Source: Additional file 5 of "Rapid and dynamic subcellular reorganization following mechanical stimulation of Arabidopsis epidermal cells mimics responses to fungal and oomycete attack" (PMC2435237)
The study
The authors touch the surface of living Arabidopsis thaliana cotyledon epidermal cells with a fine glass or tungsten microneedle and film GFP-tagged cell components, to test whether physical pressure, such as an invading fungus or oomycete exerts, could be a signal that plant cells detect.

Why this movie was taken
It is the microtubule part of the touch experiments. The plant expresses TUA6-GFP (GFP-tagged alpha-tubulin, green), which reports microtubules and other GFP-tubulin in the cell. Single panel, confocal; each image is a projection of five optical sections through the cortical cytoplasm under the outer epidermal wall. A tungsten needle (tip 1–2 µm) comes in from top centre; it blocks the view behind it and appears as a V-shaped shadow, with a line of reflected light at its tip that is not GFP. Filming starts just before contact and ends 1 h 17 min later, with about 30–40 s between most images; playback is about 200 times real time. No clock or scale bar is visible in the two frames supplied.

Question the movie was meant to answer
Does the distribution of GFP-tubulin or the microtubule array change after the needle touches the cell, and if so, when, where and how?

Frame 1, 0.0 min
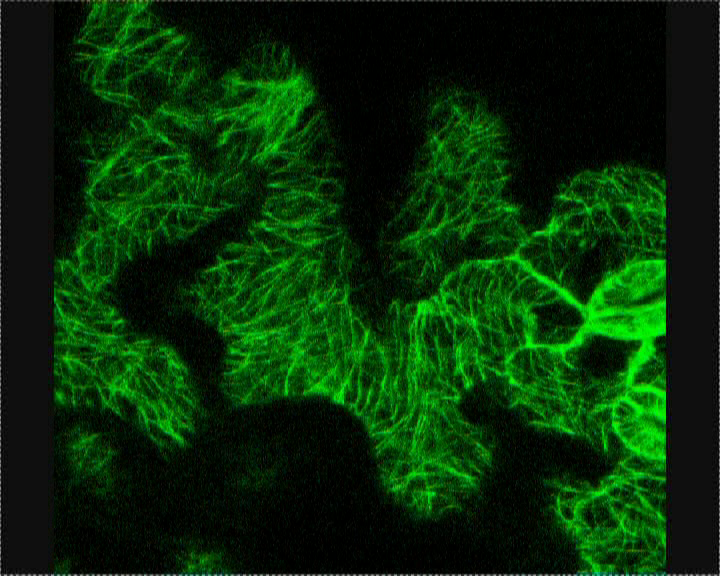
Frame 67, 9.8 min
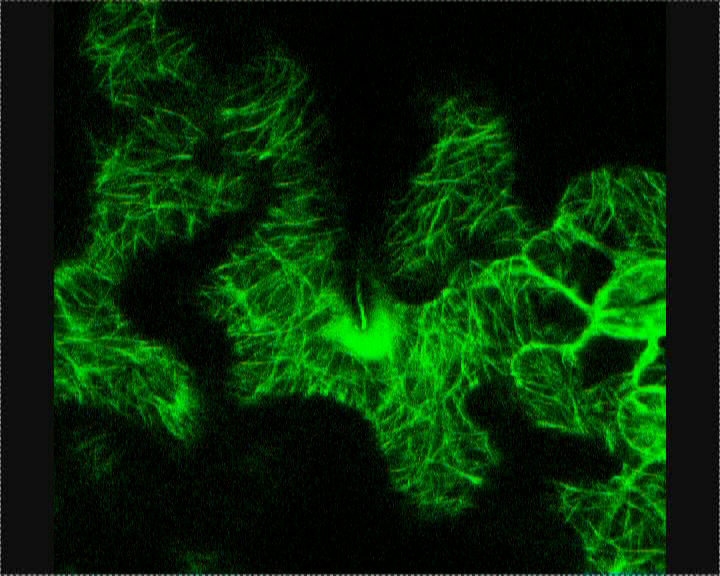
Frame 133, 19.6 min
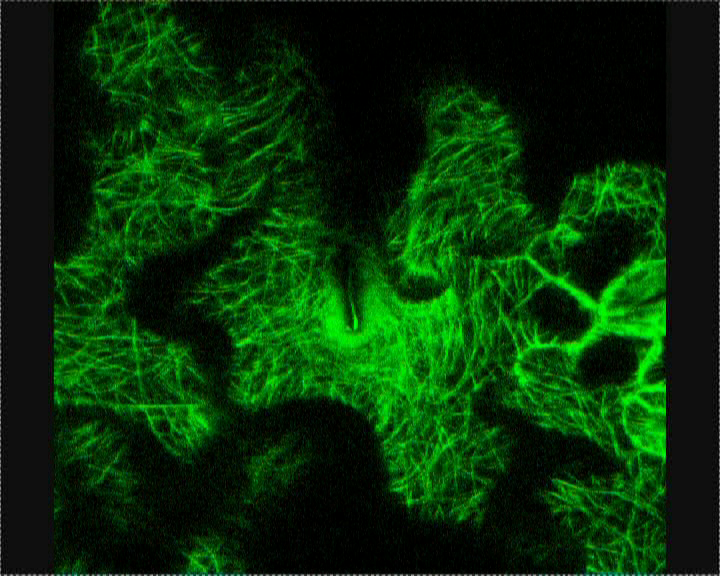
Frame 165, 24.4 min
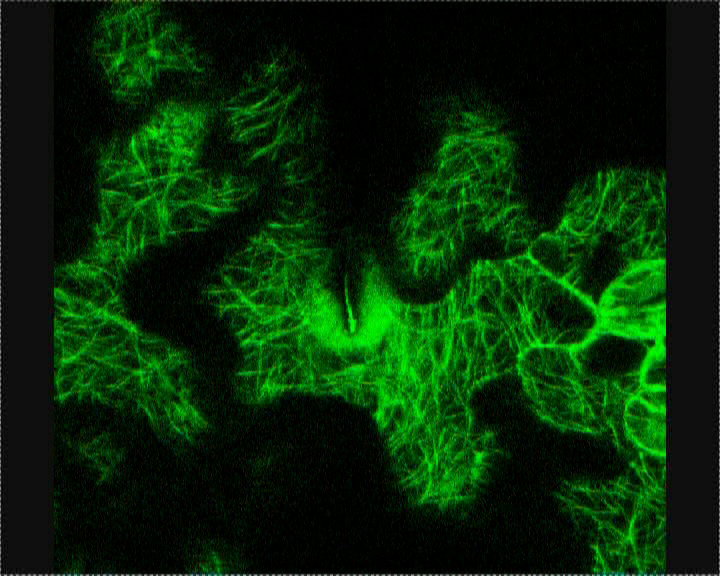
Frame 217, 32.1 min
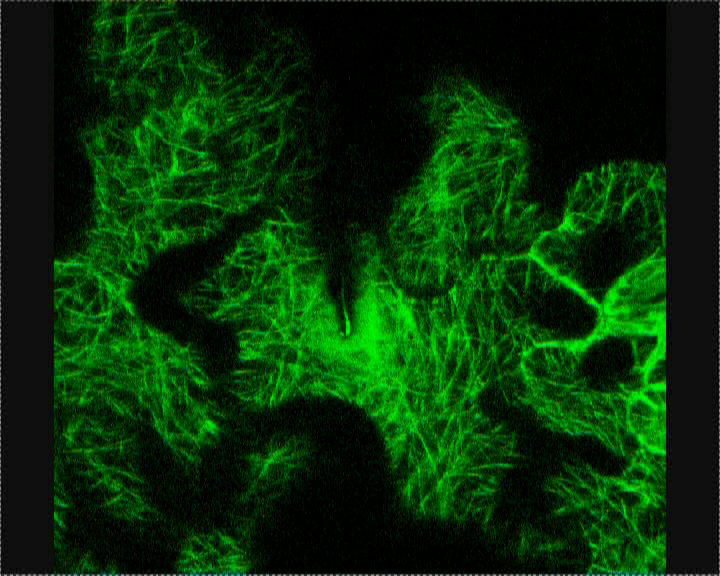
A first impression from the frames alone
The tubulin accumulation starts after a delay and then builds abruptly. Frames: the tip is over the cell by about 1.6-2.1 min, yet at 4.3 min the microtubules beside it still look much as they did before contact. A small patch is clear at 6.5 min and a dense body by 8.2-8.8 min. Inference: a lag of minutes followed by growth within about two minutes suggests a threshold or a signalling and transport step between pressure and delivery, not passive displacement. Increasing force, or true contact later than it appears, could mimic the lag. Accumulation at a contact site is itself expected from pathogen studies; the switch-like timing is what deserves attention.

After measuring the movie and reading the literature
Tubulin gathers minutes after a needle touch
In the two touched tubulin movies examined, tubulin gathers beside the needle tip only after a delay and then builds over a few images; the authors already timed and published this delay, and it does not show a threshold switch.

Whether the delay reflects a threshold cannot be tested in this movie: nobody measured force, and the moment of contact was judged from focus while the needle was slowly advanced.

What is seen is simpler. In this cell the tubulin signal just below the tip stays at 94-106 grey levels over images 1-6, then climbs 119, 123, 164, 209, 231. By the authors' clock, matched by eye to Fig. 4, a small patch appears at 4:50-5:22 and a dense body by 6:26-8:11. The reader's times are about right. It clears the spread of other places in the cell only from image 9; images 7-8 rest on the eye.

Several measurements soften 'abrupt'. A sigmoid of about 1.8 min fits the first twelve images better than a ramp, step or line, so this is a build-up and not a jump. The plateau is mostly display saturation, and the area continues to spread. Image 12 follows a refocus-like brightness step. The lag is not empty either: a diffuse strand is visible by images 4-6, which the authors mark at 3:16, and the bright-area measure already rises somewhat. The tip reflection climbs until image 6, just before the patch. It also follows focus, so it is no force gauge, but the earliest images fall below what focus predicts: the needle was probably still arriving.

The delay is seen in 2 of 2 touched tubulin movies (this one and S6). Among four other touched movies opened, it is measured in two (S6 and actin S4), seen by eye in one (ER S9) and not seen in one (actin S3). The one untouched tubulin movie shows passing strands and no standing body, though it is a single plane for 6 min.

I favour a touch response with minutes of cellular latency, in which loosened or depolymerised tubulin gathers with cytoplasm under the tip (about 60%, inferred). Late contact or rising load is the serious rival (about 25%); hidden continuous gathering (10%) and passive displacement (5%) are weaker. A switch is a 10% sub-case.

All but the fitted curve is in the source paper. It gives 129-259 s to the first microtubule change (mean 196 s, n=4), shows this sequence in Fig. 4 and related cells in Fig. 5, and proposes stretch-activated channels and calcium. The nearest other paper opened, PMC4566988, ties microtubule-depleted zones to calcium plumes in transfer cells without touch. The finding is real, already reported, and its switch-like reading is undecided.

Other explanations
1) Late true contact or rising load, about 25%. FOR: reflection climbs through images 2-6 and levels near onset; slow advance; images 0-3 (0, 0, 784, 3862) lie below the 5000-6000 that focus predicts. AGAINST: reflection also follows focus (r = -0.77, images 12 on); from image 4 some 95 s still pass before image 7. The refuting test, a force trace, does not exist.
2) Continuous gathering from contact, hidden at first by bright microtubules, about 10%. FOR: early strand, early area rise, five-image build-up. AGAINST: half-disc mean does not creep over images 1-6.
3) Passive displacement at contact, about 5%. AGAINST: no immediate rise; patch grows with tip nearly still. Motion below the tip (2.6 px over images 1-6) equals general drift (2.2-2.6 px), so indentation is not measurable.
4) Saturation and refocus: explain the plateau and part of image 12, not the onset at image 7.

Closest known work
Nearest: PMC2435237 (source, opened): same movie, same delay, same signalling idea; left as new is only a fitted growth curve. PMC4566988 (opened in passages): Vicia transfer cells whose microtubule-depleted zones need cytosolic calcium plumes; it cites the source's 20 um zones, but has no touch and no minute-scale lag, and it argues against force from ingrowths as the trigger there. PMC3985187 (not opened; search listing): microtubules align with tension in pavement cells; different response. PMC8137707 (opened with keyword search only, no match): chloroplast movement to fungal entry.

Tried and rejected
Tip reflection as a load gauge: follows focus. Lateral motion as an indentation gauge: equals drift. Early tip tracking picked microtubules in images 0-2, so the position was held fixed. Far-field normalisation: the far field dims and jumps with focus, so raw values with the near ring are preferred. Whole-image maximum rise: does not separate touched from control early on. Fits rest on 12 serially related, partly saturated points: descriptive only. Area ramp fit unreliable. S9 intensity confounded; S3 negative. Literature search used broad queries and found no closer paper than the source.

